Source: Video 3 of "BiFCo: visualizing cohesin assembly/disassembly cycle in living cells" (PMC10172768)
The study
The authors tag two subunits of the cohesin ring in fission yeast (Schizosaccharomyces pombe), Rad21 and Psm1, with complementary halves of Venus YFP. Neither half fluoresces alone; yellow signal is expected only where the two subunits are together in a complex (the BiFCo system). They use it to follow cohesin in living cells.

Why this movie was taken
It tests the system in a mutant of a cell cycle regulator. The cells carry BiFCo in the temperature-sensitive cut9-665 background, in which the APC/C is inactive at 36°C. The APC/C normally targets securin for destruction, freeing separase to cleave Rad21. Cells were grown at 25°C, shifted to 36°C for 4 h, then mounted and filmed, still hot, for about two more hours. Single merged panel: yellow is BiFCo, grey is bright-field. Each frame is a sum projection of 15 slices, 0.28 µm apart; images were taken every 3 min. No clock or scale bar is printed.

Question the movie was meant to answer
How does the BiFCo signal behave over time in cells without APC/C function, and how does this relate to what the cells do?

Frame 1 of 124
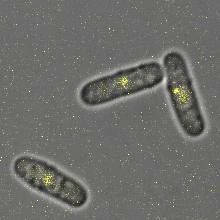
Cohesin holds replicated sister chromatids together in these three rod-shaped fission yeast cells. Psm1 and Psm3 form a ring that Rad21 closes, and Venus can fluoresce only when the half on Rad21 has joined the half on Psm1. At anaphase, the APC/C normally has securin destroyed, which frees separase to cut Rad21 on the chromosomes so the sisters can part. Inactive Cut9, an APC/C subunit, should block that step. The movie therefore asks whether Rad21-Psm1 complexes persist without APC/C function, and what the cells do meanwhile. In other work, cut9 mutants often septate anyway, either slicing through an undivided nucleus or pushing it aside and leaving an empty compartment (PMC7814194). Rejoined Venus halves often separate poorly, but in this study's cycling cells BiFCo dims sharply as the nuclei part, so the reporter can lose signal within minutes.

After 4 h at 36°C, longer than a typical cell cycle, most cells have probably reached the mitotic block. Each cell still carries BiFCo signal near its middle, where the nucleus should lie, so complexes are present. One cell of the touching pair has a compact bright focus beside a broader patch, perhaps cohesin-rich chromatin next to the rest of the nucleus; without a DNA or spindle marker, its mitotic stage is unproven. No cell shows a clear septum, so none has visibly begun to divide.

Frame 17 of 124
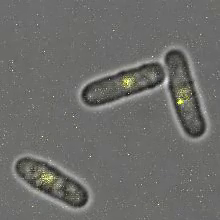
The cells keep their Rad21-Psm1 complexes and still do not divide. BiFCo persists as one central zone per cell, with no separation into two daughter masses and no clear septum. This fits cohesin being spared without APC/C activity, although stable Venus pairing could also preserve the signal.

In one cell of the touching pair, the compact focus travels around the broader patch. It starts on the side nearer one tip, reaches the opposite side, overlaps the patch, then emerges at its flank. Such movement suggests a mobile chromosomal domain within or at the edge of one nucleus, perhaps cohesin-rich centromeres or condensed chromatin moved by microtubules. A wandering aggregate of tagged protein remains possible, and the movement does not show sister separation.

That cell also lengthens slightly, so some tip growth may continue. Because fission yeast normally pause elongation in mitosis, its mitotic arrest remains uncertain.

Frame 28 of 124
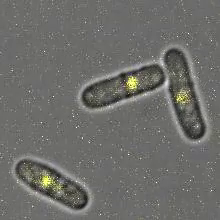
The left-hand cell of the touching pair begins to septate while its Rad21-Psm1 complexes stay in one mass. Dark ingrowths appear on its two sides by frame 25 and strengthen by frame 28, beside the nucleus rather than across it. The mass was already shifting toward the touching tip and does not split, so cytokinesis starts without evident sister separation.

BiFCo in that cell becomes brighter and more compact, roughly doubling its concentrated signal. The isolated cell's signal rises about as steeply, whereas the neighbour's stays level, so a shared imaging change is unlikely to explain the gain. The chromatin may be condensing, gathering existing complexes into a smaller volume. New complex assembly or slow Venus maturation could also add signal, and this movie has no DNA marker to separate these possibilities.

In the neighbour, the wandering focus settles back into the broader patch, which fits a domain attached to the nucleus, though overlap in projection could hide a separate aggregate. This cell again lengthens slightly while the other two hardly do, keeping its mitotic arrest in doubt. It shows no septum.

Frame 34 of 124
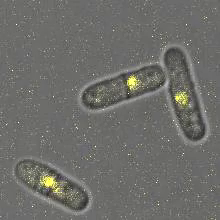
The left-hand cell of the touching pair now spans itself with a septum without dividing its chromatin. Its ingrowths join by frame 31 into a thin dark line beside the nucleus, and the whole BiFCo mass lies on the side toward the touching tip. Septation has therefore escaped the block while Rad21-Psm1 complexes stay together. The mass began shifting before the ingrowths appeared, so the septum is not the only thing that moved it. In mitotically arrested fission yeast, including cut9-665, actin drives the nucleus off centre, and septation can then leave one compartment without a nucleus (PMC7814194). The septum here seems to be doing the same.

In the isolated cell, dark cortical marks flank the boundary between the bright focus and its fainter patch. A septum may be starting there and could cut through chromatin, but no complete wall is visible.

The neighbour's signal stretches, then compacts again without splitting. BiFCo looks brighter in the neighbour and the isolated cell at the end but not in the septating cell, while bright-field contrast fades, so this single step is not good evidence for new cohesin assembly.

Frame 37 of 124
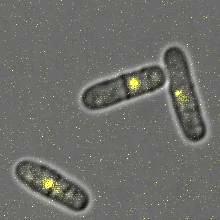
The left-hand cell of the touching pair keeps its septum, which has missed the chromatin. The line looks bolder partly because bright-field contrast returns. A narrow gap separates it from the BiFCo mass, which has rounded up in the compartment nearer the touching tip. This strengthens the earlier reading: septation proceeds while Rad21-Psm1 complexes stay together in one undivided nucleus, probably leaving the other compartment without one. Bright-field alone cannot show whether the wall is sealed.

In the neighbour, the compact focus emerges again at one edge of a dimmer patch, so its earlier compaction was probably overlap of the two rather than lasting condensation. Its patch and the isolated cell's nuclear signal fall back to about their earlier level while the septating cell stays bright, so the brightening of those two cells at the last step was brief and does not indicate lasting cohesin gain.

The isolated cell keeps its cortical marks beside the signal, but no complete septum is visible, so chromatin cutting there remains unproven.

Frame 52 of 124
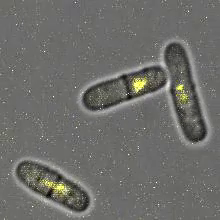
The isolated cell is now building a septum across chromatin that has not divided. The dark ingrowths on its two sides become stronger and point toward each other, while BiFCo forms a continuous, narrowed band through the gap between them. This strengthens the earlier suspicion of a "cut" in progress, but no wall crosses the signal yet. Most of the brightness has moved from one side of the division plane to the other, leaving a fainter tail behind. The ingrowing septum may be squeezing the nucleus, or chromatin may be shifting through the gap. The uneven, connected signal does not look like clean sister separation.

In the septated cell, the complexes stay in the compartment toward the touching tip, and the other shows no BiFCo mass. Its compact round shape was temporary: the mass loosens, elongates and turns irregular, while moving away from the wall.

The neighbour's focus swings around its patch and ends clearly apart from it, but they have merged before. This cell still lengthens slightly and shows no septum.

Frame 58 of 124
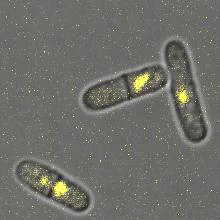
The isolated cell parts its undivided chromatin into two very unequal BiFCo masses on either side of the septum. The connecting band breaks within about three minutes, leaving a small mass in one compartment and a large, bright one close to the wall in the other. This fits the earlier suspicion of a "cut", with the closing septum severing the chromatin, but most of it has been pushed through the gap to one side. In mitotically arrested fission yeast, ring constriction can shift the nucleus aside and so spare it from cutting (PMC7814194); this cell may be a partial escape. Anaphase would be expected to give two similar masses pulled apart. Both masses still fluoresce, so the Rad21-Psm1 signal persists without APC/C function. A faint chromatin thread could still join them, and sealing of the wall is unproven.

In the septated cell, the mass stretches obliquely without splitting, and no BiFCo mass enters the other compartment. The neighbour's focus rejoins its patch as one compact mass, again favouring a mobile domain of one nucleus, and this cell forms no septum. All three cells brighten at the end, most strongly the isolated cell, as bright-field contrast also fades; focus and compaction may contribute, so new cohesin assembly cannot be inferred from this step.

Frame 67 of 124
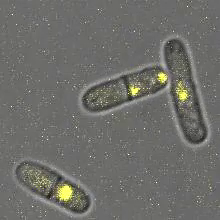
The left-hand cell of the touching pair now divides its BiFCo mass, inside one compartment and about half an hour after the septum spanned the cell. The mass stretches into a bent band and, within about three minutes, becomes two bright masses about a cell width apart: one beside the wall, the other at the touching tip. This rapid poleward movement resembles anaphase driven by an elongating spindle, so the APC/C block may have leaked in this cell. Yet the concentrated signal falls by at most about a quarter, whereas BiFCo in this study's cycling cells dims severalfold as the nuclei part. That makes a full, normal anaphase less likely. A spindle may instead have dragged unseparated chromatids apart, or torn the nucleus. Retained signal still does not exclude some cleavage, since in fission yeast separase is known to cleave only a small fraction of Rad21.

In the isolated cell, the small mass fades in place and by frame 67 is only a diffuse haze, while the larger one rounds up and gains about as much signal as the small one loses. The fragment may be dispersing or losing its complexes, or they may pass to the large mass through a bridge that the septum has not yet sealed.

The neighbour's mass stretches into two lobes, then partly regathers without separating or septating.

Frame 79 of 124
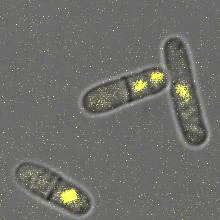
The septated cell of the touching pair seems to be leaving mitosis with two nuclei in one compartment. Its two BiFCo masses back away from the wall and the tip, first the one by the wall and then the one by the tip, and both become larger and looser while a gap remains between them. In normal fission yeast, nuclei drift back like this once the anaphase spindle disassembles, and their chromatin decondenses. This makes a leaky APC/C block more plausible, though a hidden chromatin bridge could also draw the masses together. Their fuller signal may include reloaded cohesin, but chromatin spreading and Venus maturation remain possible. No septum forms between them.

In the neighbour, the compact focus blends into one oblong mass without splitting, and the cell still lengthens slightly, so its mitotic arrest stays doubtful.

In the isolated cell, the large mass remains bright and moves slightly off the septum, while haze in the other compartment fades further, supporting loss or dispersal of the severed fragment's complexes.

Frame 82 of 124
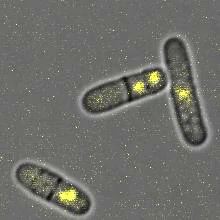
The septated cell of the touching pair keeps its two BiFCo masses as separate bodies in one compartment. They round up slightly, and the one by the tip edges a little further inward, but the gap between them stays open. A tight chromatin bridge pulling them back together is therefore somewhat less likely, and two nuclei remain the better reading. Their looser spread at the last step has not continued, so decondensation and cohesin reloading gain no support. The septum looks darker, but bright-field focus sharpens everywhere, so this does not show wall growth.

In the isolated cell, the large mass stretches slightly back toward the septum without a visible crossing. The faint haze in its other compartment resembles that in the septated cell's empty compartment, so it may be mostly cytoplasmic background rather than complexes released from the severed fragment, as I suggested earlier.

The neighbour's mass becomes dimmer and less oblong, a brighter core within a fainter halo, still undivided and without a septum.

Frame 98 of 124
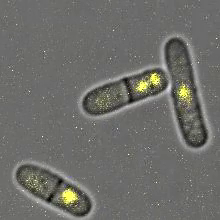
The septated cell of the touching pair draws its two BiFCo masses close together inside one compartment. They keep their gap at first. Late in the interval the mass by the wall moves inward, leaving the two almost touching but still distinguishable. Interphase microtubules normally keep the fission yeast nucleus in the cell middle (PMC7814194), so two nuclei sharing a short compartment could cluster this way. A persistent chromatin bridge would do the same, so I was too quick to count the open gap against it.

The isolated cell's septum now reads as one continuous dark line, though focus may contribute. Its large mass rounds up, with no signal crossing the wall, so Rad21-Psm1 complexes stay concentrated on one side. Neither septated cell splits in two, although one has carried its wall for over an hour. In cells arrested without the APC/C activator Slp1, daughters likewise septate but do not separate (PMC9340479).

The neighbour stops lengthening, after growing by about a fifth since the movie began. Because fission yeast normally pause elongation in mitosis, it may now be entering mitosis, though a general slowing of growth would look the same. Its mass stretches along the cell axis, then shortens again, leaving a faint tail; it neither divides nor septates.

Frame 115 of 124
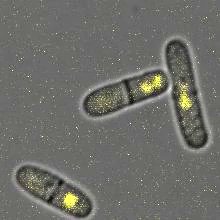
The septated cell of the touching pair keeps its two BiFCo masses pressed together in one compartment. They stay in contact but remain two lobes, and the pair shifts slightly toward the touching tip. Steady contact without full merging fits two clustered nuclei, but one incompletely divided, dumbbell-shaped nucleus would look the same, and only a nuclear envelope marker could tell them apart.

In the neighbour, which has stayed the same length, the mass stretches along the cell axis, and its bright part moves from one end to the other, leaving a dimmer patch behind. The halted growth makes a mitotic arrest more plausible than before, and the shift could be an arrested nucleus being pushed off centre. A cohesin-rich domain moving within one nucleus remains possible; neither looks like sisters separating. The cell still shows no wall.

In the isolated cell, the large mass stays bright and compact and edges away from the septum. The middle of that septum looks fainter again, so its earlier continuous appearance does not prove closure. Rad21-Psm1 signal thus persists in every main mass, and both septated cells remain joined, the older wall now over 80 minutes old.

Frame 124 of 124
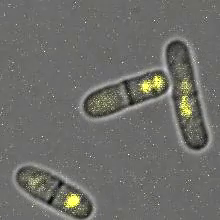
The APC/C-deficient cells end the movie still carrying Rad21-Psm1 complexes, although two have septated. In the neighbour, which no longer grows, the bright BiFCo domain moves further along the cell axis and then lengthens, leaving a dimmer patch connected by a narrowed bridge. Dark cortical marks now flank that bridge on both sides, so this cell is probably starting a septum across one undivided nucleus, as the isolated cell did earlier. The unequal, linked parts suggest a nucleus being squeezed or pushed to one side, but early separation or tearing of chromatin cannot be excluded.

The septated cell of the touching pair keeps two lobes in one compartment. They look slightly rounder, with a clearer notch between them, which mildly favours two clustered nuclei. The isolated cell's large mass stays compact. The faint signal in its other compartment is no stronger than the haze in the septated cell's empty compartment, so it is probably cytoplasmic background and gives no evidence that the severed fragment keeps complexes.

Overall, persistent BiFCo fits Rad21 being spared, and septation does not require its loss. Slow Venus maturation or stable pairing could still contribute, and the one late division suggests the block may leak.

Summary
Cohesin closed by Rad21 holds sister chromatids together until the APC/C allows separase to act. BiFCo reports Rad21 and Psm1 in one complex. All three cells keep BiFCo masses throughout. Each acquired image is shown for three frames, so one frame is about one minute and the movie lasts about two hours, as stated.

The left-hand cell of the touching pair starts septal ingrowths by frame 25 (about 24 min), and a line spans the cell beside its undivided mass by frame 31 (30 min). The isolated cell septates across its chromatin, leaving unequal masses by frame 58 (57 min). The smaller is gone as a concentrated mass by frame 67 (66 min). Between frames 61 and 64 (60–63 min) the left-hand cell splits its mass inside one compartment; the two parts later cluster. The neighbour grows by about a fifth until roughly frame 79, then stops, so it was probably in interphase at first and may have entered mitosis late. By frames 118–124 dark cortical marks flank its constricted mass, probably the start of a septum.

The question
The movie answers partly. Rad21-Psm1 signal persists and rises severalfold, while the background stays steady. Over the first half hour it climbs in the two cells about to septate but not in the growing neighbour. The display hides weak signal and saturates in bright masses, so the exact gain is uncertain, and compaction, new complexes and Venus maturation could all contribute. Septation does not require signal loss: frame 31 shows a septum beside an undivided mass, and frame 58 unequal masses across a septum. Both a "cut" nucleus and a displaced nucleus with an empty compartment are known in cut9-665 (PMC7814194).

The study's own cycling cells are a useful comparison: their BiFCo dims severalfold within minutes as nuclei separate, then recovers. Stable Venus pairing alone is therefore a weaker explanation for persistence here, which fits APC/C-dependent cohesin disassembly. Limits remain: only three cells, no chromatin or spindle marker, comparison cells filmed and displayed differently, and one cell that was probably not arrested at first.

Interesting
1. The left-hand cell splits its BiFCo mass after septation, inside one compartment, losing at most about a quarter of its concentrated signal. A leaky block, or a spindle dragging unseparated chromatids, could explain it; the small loss favours the second. The split is clear; its cause is uncertain. Film tubulin, a centromere tag and securin (Cut2), and test uncleavable Rad21.

2. The severed mass in the isolated cell loses concentrated signal while the larger one gains about as much. Complexes may disperse from a fragment without functional chromatin or an intact envelope, or pass back before closure. I am confident of the fading, less of its cause. Film a histone, an envelope marker and a septum dye, and photobleach one compartment to test sealing.

3. The neighbour's bright focus repeatedly leaves and rejoins a dimmer patch as the cell grows. A similar dot beside a patch appears in the study's cycling cells between divisions, so it could be a cohesin-rich domain of the interphase nucleus, such as clustered centromeres, though an aggregate is possible. The movement is clear; its identity is a guess. Label centromeres, spindle pole body and nucleolus, then depolymerise microtubules.

